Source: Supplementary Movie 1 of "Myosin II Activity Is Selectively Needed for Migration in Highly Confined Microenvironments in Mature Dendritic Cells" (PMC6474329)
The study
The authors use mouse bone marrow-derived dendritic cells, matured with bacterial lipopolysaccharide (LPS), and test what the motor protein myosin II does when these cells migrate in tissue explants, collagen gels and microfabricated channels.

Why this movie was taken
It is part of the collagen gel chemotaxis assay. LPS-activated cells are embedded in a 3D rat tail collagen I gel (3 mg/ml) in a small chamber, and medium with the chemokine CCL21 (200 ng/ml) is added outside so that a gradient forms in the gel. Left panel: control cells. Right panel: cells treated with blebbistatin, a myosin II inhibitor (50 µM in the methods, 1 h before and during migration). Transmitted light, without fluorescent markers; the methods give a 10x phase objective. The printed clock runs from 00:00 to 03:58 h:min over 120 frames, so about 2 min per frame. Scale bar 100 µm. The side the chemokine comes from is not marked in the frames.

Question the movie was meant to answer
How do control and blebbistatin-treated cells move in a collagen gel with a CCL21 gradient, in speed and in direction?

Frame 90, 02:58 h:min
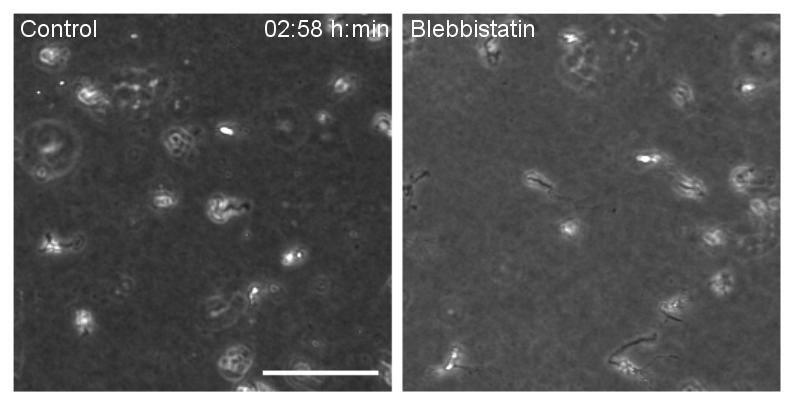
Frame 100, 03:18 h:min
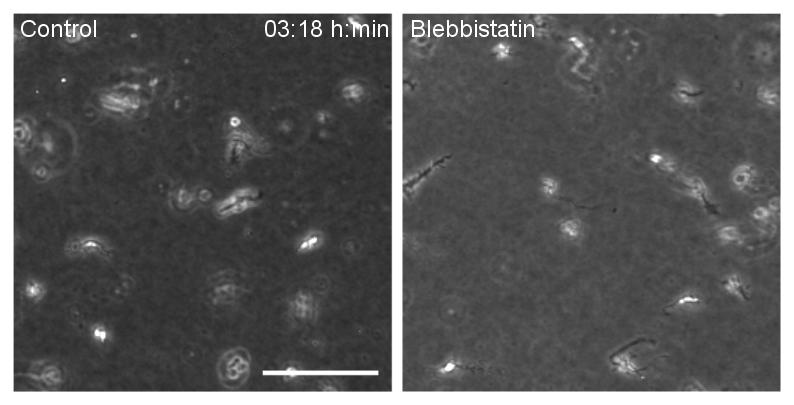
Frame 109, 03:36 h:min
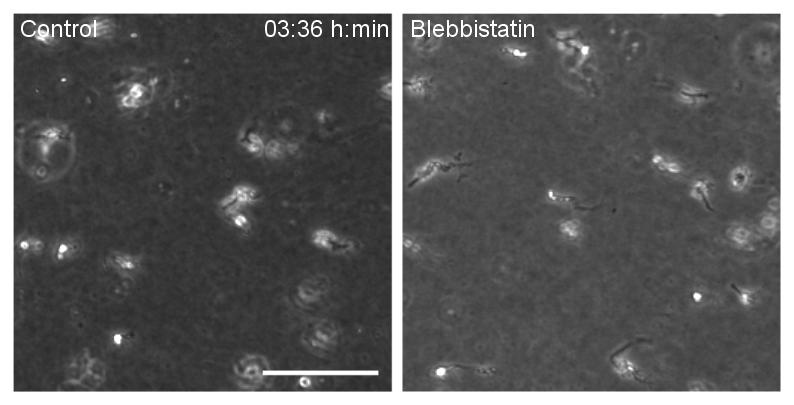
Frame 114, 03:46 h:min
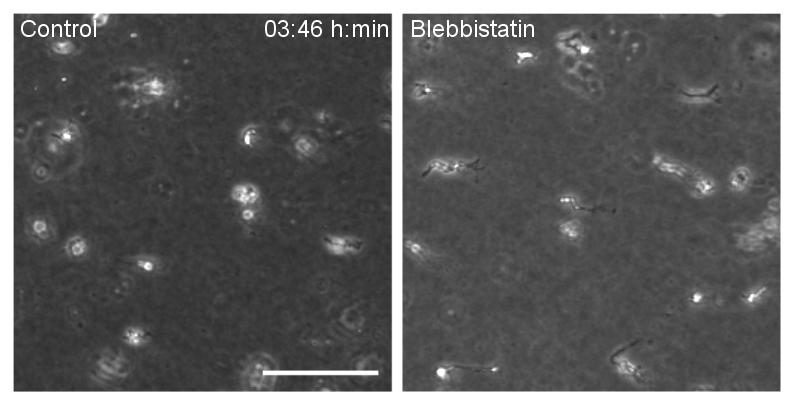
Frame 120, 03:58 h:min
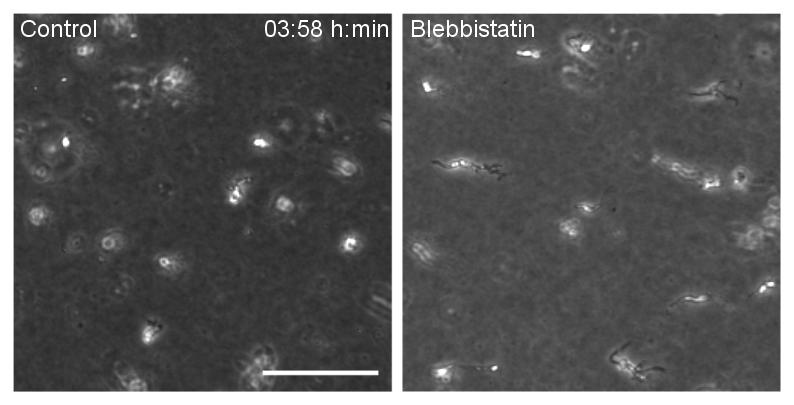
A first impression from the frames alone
An inhibited cell's forward process thins to a thread with a bright bead at its tip while the body slips back: possible start of fragmentation. Seen: after losing an upper arm by 03:18, the cell sends a forward process and its body slips slightly backward. From about 03:44 to 03:58 the process is a thin thread ending in a bright bead roughly 40 µm ahead; bead and body both stay nearly still. The notes mention the bright tip without explaining it. Established: actomyosin contraction helps amoeboid cells stay coherent when parts of the cell compete. Inference: without it, a piece of the front may be pinching away as a fragment, and the backward slip may be recoil or reaction against an anchored front.

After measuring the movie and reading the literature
Immune cell's front arm balls up, still tethered
In one myosin-inhibited dendritic cell the end of a forward arm gathers into a bright bead about 45 µm from the body and is still joined to it by a thread when the movie ends, so no break is seen, while one untreated cell in the same movie really does leave two beads behind.

Dendritic cells explore collagen with several arms and withdraw the losers, which needs actomyosin. The finding asks whether one myosin-inhibited cell, unable to withdraw an arm, starts to break apart.

Against that first. In the 1 cell concerned, no break is seen. I tested the thread against some 360 shifted control lines: in frames 118-120 its contrast is -10.6 against -0.3 +/- 1.0, with all five segments present, and next to the body it is as strong as in frames 104-106. Only in frame 120 alone is one segment unresolved. Also, 1 control cell, with myosin working, leaves two small beads at its rear and moves off; they remain to the end, shifting 3-5 px. With 1 cell on each side, and the bead at the front in one and at the rear in the other, neither a drug effect nor its absence can be claimed.

The picture itself is confirmed. The forward arm was out by frames 86-92. The cell took back its upper arm at frames 99-101. A bead then grew at the end of the forward arm: signal in a fixed box was 35 at frame 99, 1183 at 110 and 3377-3677 at 118-120. The wide dark part behind it was gone by frame 115, leaving a uniform thin line. The bead moved about 4 µm outward, then stayed still, 45-46 µm from the body. Drift was below 0.1 px. It is cell material, not debris.

The body did slip back about 7 µm, also when the upper arm is excluded from the measurement. But the slip ended by frame 106, before the bead brightened, and ran with the loss of the upper arm. Recoil from pinching is therefore not supported. What the tip holds on to, and whether myosin matters, is untested. The rounded, blebbing body at the end leaves a sick cell possible.

Sampled whole-field sheets show no second lasting tethered front bead in either field. One other blebbistatin cell with a bright front spot was followed by its body. Video_2 cannot test this.

All four source figures give speed, direction, channel and constriction data; none shows this. Kopf 2020 already shows dendritic cells losing coherence in collagen when microtubules are removed, and entangling under ROCK inhibition. What is left as new is one tethered bead under blebbistatin alone, without an outcome: a weak lead. Longer labelled imaging with blind counts per cell-hour would decide.

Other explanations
(1) Eventual reabsorption or following by the body, an ordinary process: about 55%. For: thread intact; another blebbistatin cell had a bright spot at its front at f50 and the body was there by about f55 (1 case, by eye); nodules at (650,310) were reworked as the cell moved on. Against: this bead does not move towards the body in 14 min.
(2) Later pinching off into a fragment: about 25%. For: bead still and isolated; 1 weak segment in f120. Against: frames 118-120 averaged show the whole line; the body-side thread does not weaken.
(3) Sick or dying cell, beading and rounding: about 20%. For: body rounds and shows ring-like blebs at f118-120. Against: the control cell rounded and blebbed at f80-88 and then moved on. No death marker.
(These three are shares of the eventual outcome.)
(4) Debris or a second cell: under 5%; the bead grows from process material with no approach track.
(5) Drift, focus or display artefact: under 3%; clipping affects the peak only.

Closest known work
PMC7265309 (Kopf 2020, opened), nearest: mature mouse dendritic cells; nocodazole makes them fragment in collagen gels; Lfc-null cells fragment in over 25% in path-choice devices; ROCK inhibition does not rescue integrity, and ROCK inhibition alone entangles cells. Same: cell type, collagen, actomyosin needed to withdraw competing arms. Differs: blebbistatin alone, 1 cell, no rupture, bead not motile. In its Video 5 (path choice), rupture was only in drug-treated cells; our control shedding is of small rear beads in a gel, a different event.
PMC11473597 (migrasome review, opened by keyword): vesicles of about 0.5-3 µm at tips or junctions of rear retraction fibres. Same: bead on thread; may fit the control beads. Differs: front process, larger apparent bead (inflated by clipping).
PMC13738519 (Myo10 preprint, opened, abstract only): physical coherence of dendritic cells; other myosin.
Left as new: only the single tethered front bead under blebbistatin alone, with no outcome.

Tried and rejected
Automatic search for small bright objects: found this bead (10 frames) and, as positive control, the two shed control beads. It mostly returns parts of whole cells, so no rate per condition is claimed. Viewed and rejected: control (117,322), stationary out-of-focus object; control near (100-200,240), cells crossing; blebbistatin (310-317,650-660), nodules of a stretched cell. Sampled whole-field sheets (16 frames each) showed no second lasting tethered front bead in either field; short events could be missed. Video_2 kymographs gave no usable test.
Measurements against my first draft: thread contrast does not fade next to the body; the dark part has no steady distal movement. A tip detector was unreliable (x=520 at f104, noise) and its tip positions are not used. Control beads are not perfectly still: they shift about 3-5 px over 30 frames and weaken late.

